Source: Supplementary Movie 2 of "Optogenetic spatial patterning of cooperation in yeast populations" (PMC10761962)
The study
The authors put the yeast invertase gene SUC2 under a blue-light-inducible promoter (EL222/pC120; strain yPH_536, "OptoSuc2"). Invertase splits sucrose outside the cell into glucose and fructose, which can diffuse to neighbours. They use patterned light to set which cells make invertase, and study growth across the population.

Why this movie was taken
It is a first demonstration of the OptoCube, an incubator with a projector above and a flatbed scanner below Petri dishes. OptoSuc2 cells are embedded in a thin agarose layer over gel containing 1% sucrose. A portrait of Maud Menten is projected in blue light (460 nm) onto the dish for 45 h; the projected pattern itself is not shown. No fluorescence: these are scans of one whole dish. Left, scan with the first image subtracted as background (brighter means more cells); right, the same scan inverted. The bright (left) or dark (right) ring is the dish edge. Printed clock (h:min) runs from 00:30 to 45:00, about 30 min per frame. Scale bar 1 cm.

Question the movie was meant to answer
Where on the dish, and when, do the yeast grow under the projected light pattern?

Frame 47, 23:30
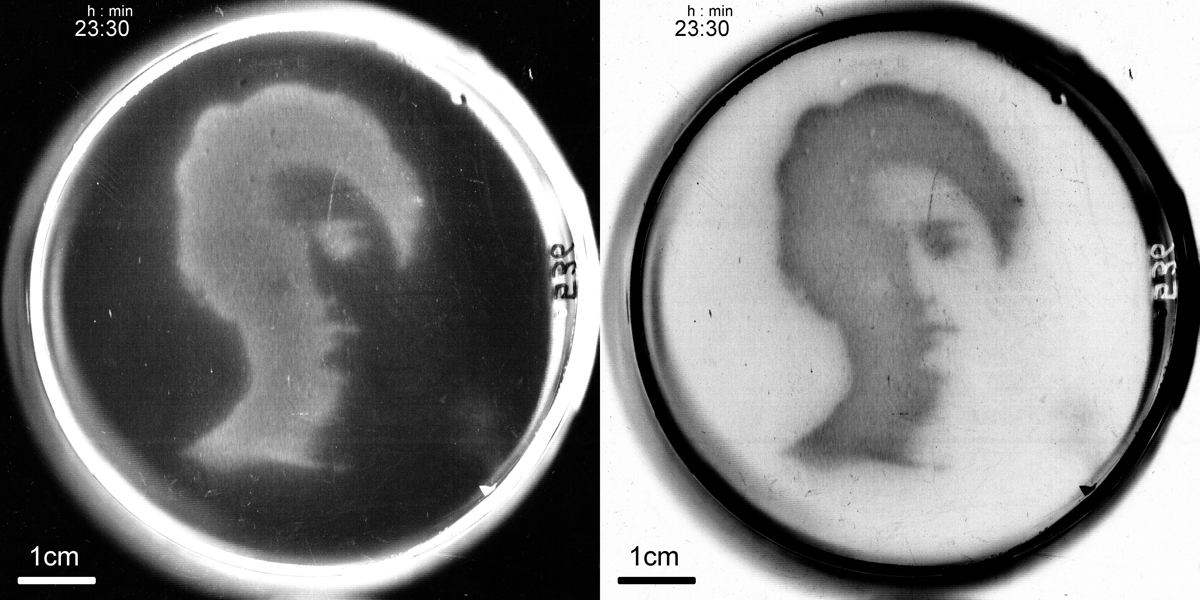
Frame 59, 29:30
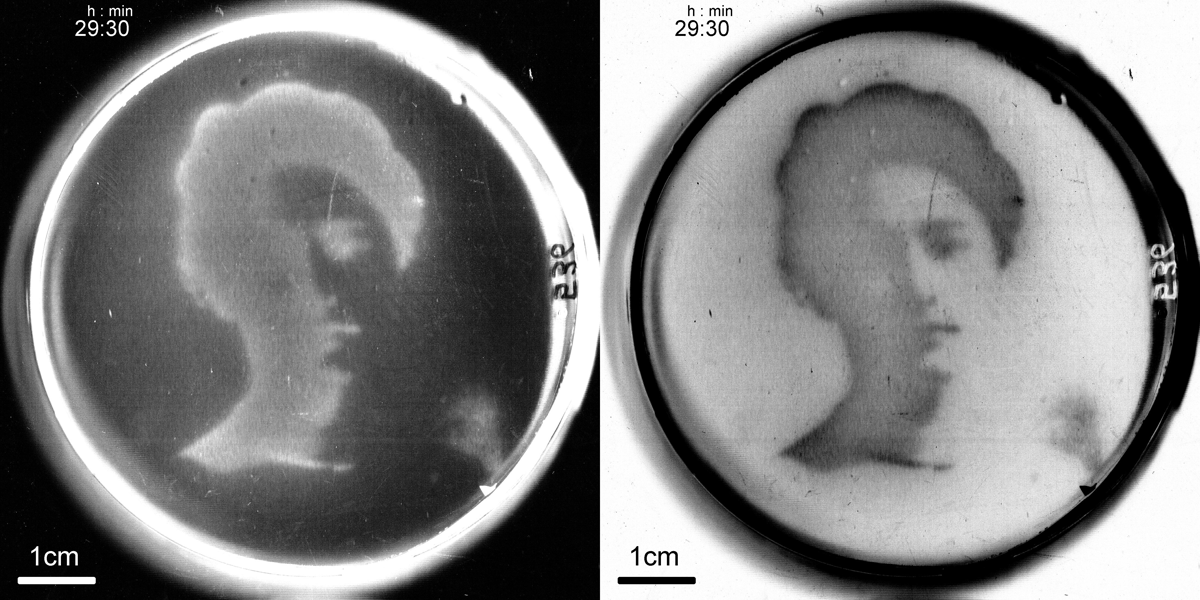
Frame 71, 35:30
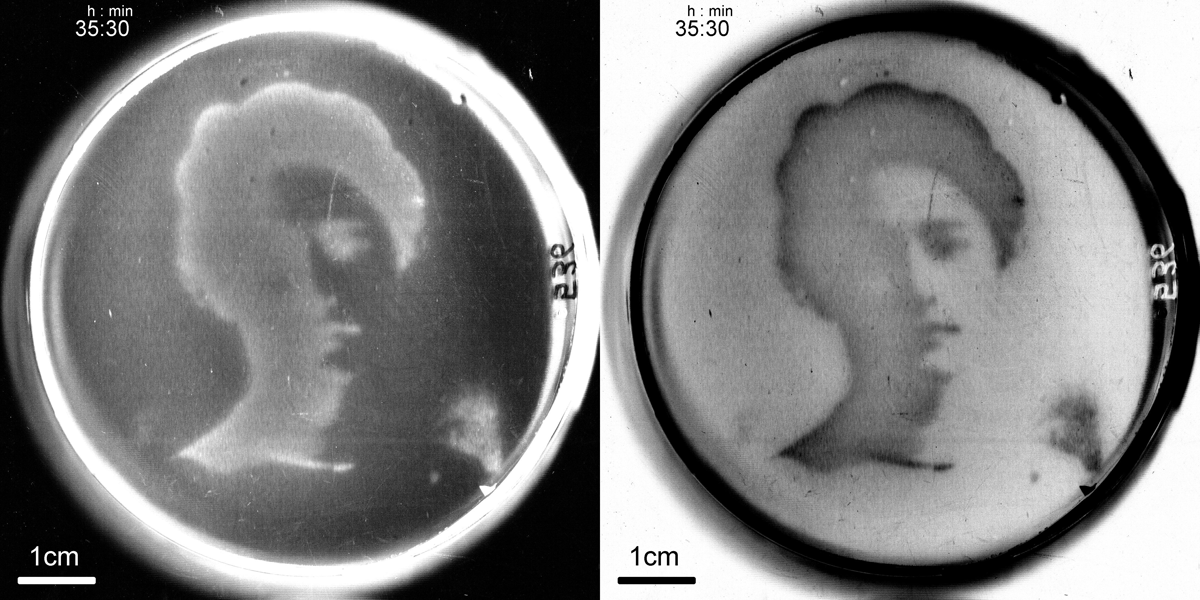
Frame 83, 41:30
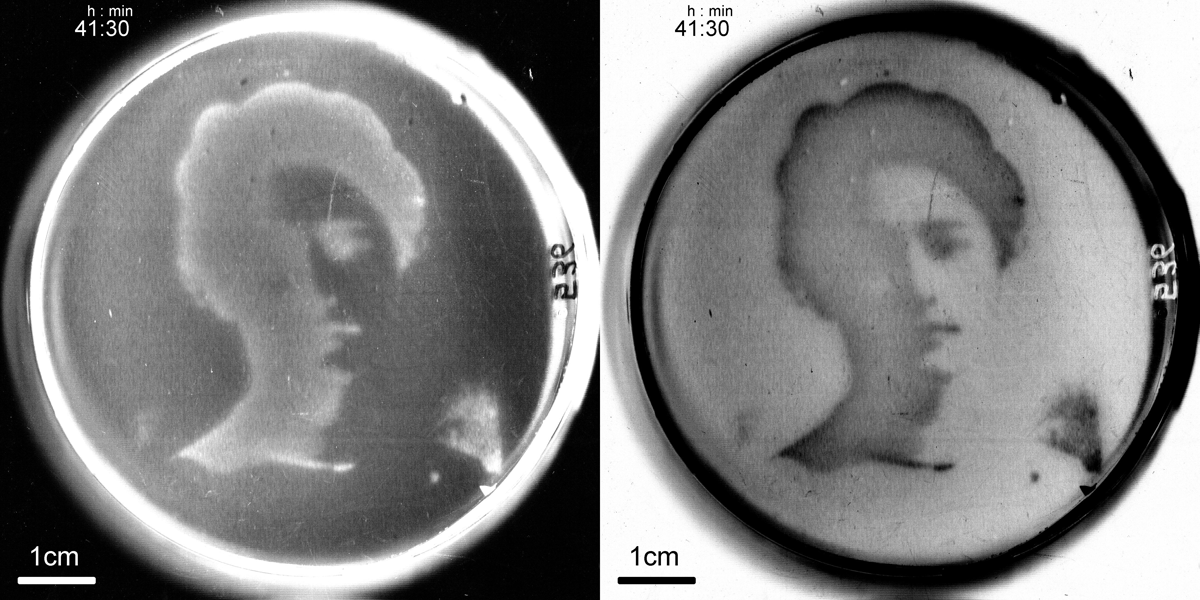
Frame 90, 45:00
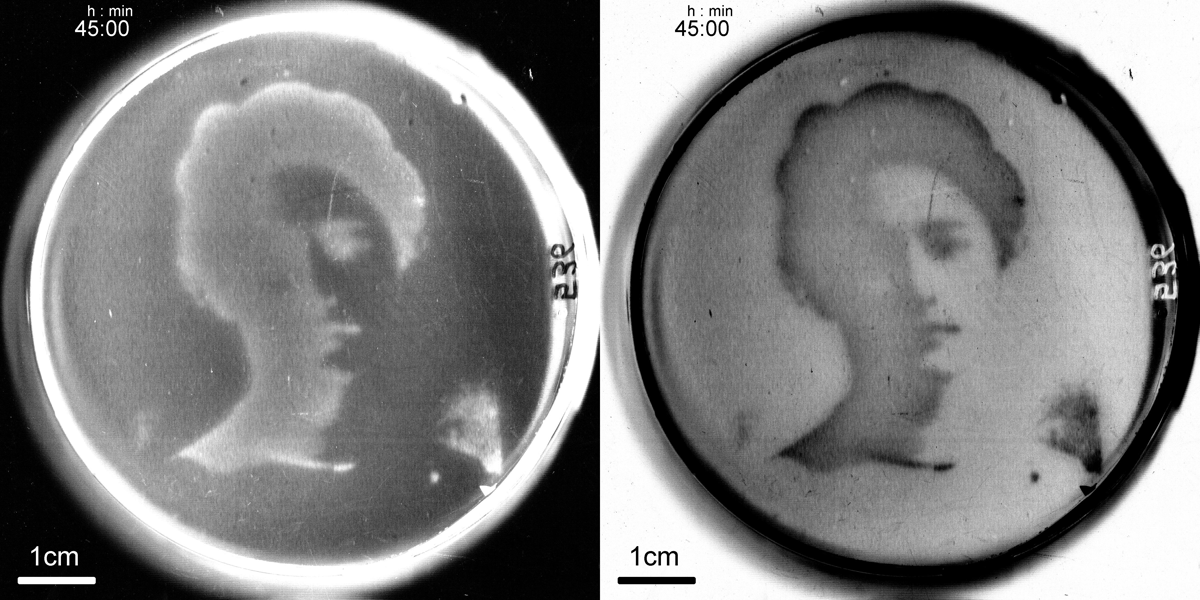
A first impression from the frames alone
Producers stop growing about 25 h before the end, yet outside yeast keep growing: the interior may lack something other than sugar. Frames: hair and neck interiors stop at about 20:00-22:00, while gel millimetres to a centimetre away thickens for many more hours and ends at, or slightly above, interior density. Knowledge: invertase in the cell wall is a stable enzyme that can keep splitting sucrose after its cell stops dividing. Inference: if the interior stopped because hexose ran out, it would be a poor source for later growth outside. Arrested producers may instead sit in usable hexose but lack nitrogen, an amino acid or another non-sugar nutrient, acting as non-growing sugar factories for neighbours whose gel still holds that nutrient. Similar final densities inside and behind the head would fit a shared non-sugar cap. Sugar leaked before 20:00, ethanol, basal SUC2 expression or stray light could also feed the outside growth.

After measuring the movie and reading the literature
Lit yeast stop early; dark yeast grow later
Yeast lit to make the sugar-splitting enzyme stop growing at about 20 h while unlit yeast keep growing for many more hours, and existing evidence points to the lit yeast using up their local sugar early rather than lacking some other nutrient, although no one measured the nutrients.

No one measured sugar or amino acids in this gel, added them back, or switched the light off, so the cause of arrest is inferred. The timing is seen. In 3 of 3 interior patches growth is 90-92% complete by 20 h, while 7 of 7 outside patches are at 11-21% and grow mostly later; the far left and the gel below the neck still rise at 45 h. A fixed display scale, no clipping and a constant level outside the dish rule out a display effect. Matching density is not general: 3 of 7 outside patches reach or pass the interior, 4 do not, and the rim goes far above it.

The order repeats in 9 of 9 dishes measured in Movies 3 and 4; equal density repeats in none.

The non-sugar reading is not supported. Plates lit uniformly at 12-25% reach 6-6.6e8 cells/mL, while full light stops near 4e8 (Fig 5), so the same gel can carry about half as many cells again. The paper's reading is that fast producers deplete sucrose, most of all at the centre of a large lit area; inefficient use of abundant hexose is known in yeast. Its sugar-only model, re-run on this outline, gives core arrest by 18-20 h with almost no sugar left and later growth outside, which does not fall when core invertase or hexose is removed at 20 h.

Several results count against a tidy story. That removal test used the paper's dark-leak rate, which overpredicts darkness; a fourfold lower rate makes distant growth too late and the rim too dense. The model lacks the shallow minimum seen 2-3 mm behind the head. Some uniform plates creep upward after their plateau.

What feeds distant dark cells is open. Yeast in darkness, even without SUC2, grow slowly on sucrose. Growth that is stronger with wider lines and begins later farther away (6 of 6 wide-line dishes) favours hexose from the lit area. The portrait's left side outgrowing its right at greater distance favours local causes such as dim light, but that left bias appears in only 10 of 15 Movie 3 dishes, and the authors report no significant activation by projector leakage.

The reader's idea has a published relative: Moreno Morales et al. proposed that light-controlled producers feed neighbours while draining leucine. The present strain is BY4741-derived, and the source assumes other nutrients are not limiting. A nutrient-cap model can imitate the portrait but predicts one final density at every light level. A mixed limit is not excluded.

Fig 4f,g resemble frames of about 20-22 h, so the figure omits the late background growth.

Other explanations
1. Non-sugar limit, arrested cells acting as sugar factories (the reader's idea): about 0.12. For: the strain is BY4741-derived (established knowledge: leu2, met15, ura3 auxotroph); PMC8386412 infers leucine limitation on similar plates; my nutrient-cap variant without dark sucrose use gives early core arrest with about 13 mM hexose left and later, denser growth at 3 mm; the shallow minimum behind the head resembles their valley and ring. Against: the tested cap gives one final density at all 6 light levels (6.28-6.29), contrary to Fig 5; with the paper's dark leak both cap sizes stop the outside by about 22-30 h, below the rim, unlike the movie.
2. Distant dark growth fed mainly by hexose from the lit area: about 0.25 beyond 5 mm; likely contributory near the contour (Fig 6b). For: in Movie 3, dark growth at 8-10 mm rises strongly with line width, and late onset moves outward with distance (22.5 to 25-30 h) in all 6 wide-line dishes. Against: portrait gain is 123 at 9-11 mm on the left but 77 at 3-4 mm on the right; hexose does not reach that far in the model.
3. Dim or stray projected light as an important contributor on the left: about 0.4. For: that asymmetry; in Movie 3 left exceeds right at 10 mm and 30 h in 6 of 6 dishes with 9.8 and 5.6 mm lines. Against: only 4 of 9 dishes with narrower lines show it; lid, plate edge or gel thickness could also cause it; onset is distance-ordered; the supplement reports OFF-state leakage but no significant activation, and the authors attribute dark growth to slow SUC2-independent use of sucrose.
4. Ethanol: about 0.1; it should also feed the flat interior.
5. Phototoxicity: under 0.05. Supplementary Fig 9 legend reports none; the lit rim keeps growing.
6. Saturation: under 0.02; the rim is far brighter and does not clip.

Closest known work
Nearest opened: PMC10761962 (source). Same data; sucrose depletion explains the core. What is left: it does not time the late background growth in this dish or test non-sugar limits.

PMC8386412 (Moreno Morales 2021, opened): nearest to the reader's idea. Light-controlled SUC2 lawns and producer spots on sucrose; poor cheater growth near producers and denser growth at the periphery; it proposes that producers supply hexose while acting as a sink for another nutrient, and compares 50% with 100% leucine. Differs: the arrested producer interior is not the subject; the pinhole plate was imaged at days 4 and 7; a different optogenetic system.

PMC2939026 (MacLean 2010, opened): abundant hexose is used inefficiently, so fast producers get lower yield. No light patterning.

PMC3153487 (Koschwanez 2011, abstract only): invertase and clumps; basis of the source model.

PMC10846273 (abstract only): about 99% of monosaccharides diffuse away from producers.

Nothing substantial is left as new.

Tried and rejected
- Shared final cap: rejected; 3 of 7 outside patches match or exceed the interior, 4 do not, and 0 of 9 dishes in Movies 3-4 match.
- Post-arrest sugar export as a required source: not required in the paper's model, but that test used one dark-leak value only, known to be too high. Not an experiment.
- Nutrient-cap variants: two cap sizes with dark sucrose use and one without. One imitates the portrait qualitatively; the cap tested against light dose (6e10) fails it.
- Fourfold lower dark leak: core arrest kept, but rim far too dense (181 vs core 12.6) and distant growth too late, so the model is not quantitative for dark gel.
- Distance from the head as the only control: timing is distance-ordered, but left and right differ. A general left bias across dishes is also not established (10 of 15 Movie 3 dishes).
- Two literature searches for non-growing producers or cells feeding neighbours gave no closer yeast case.

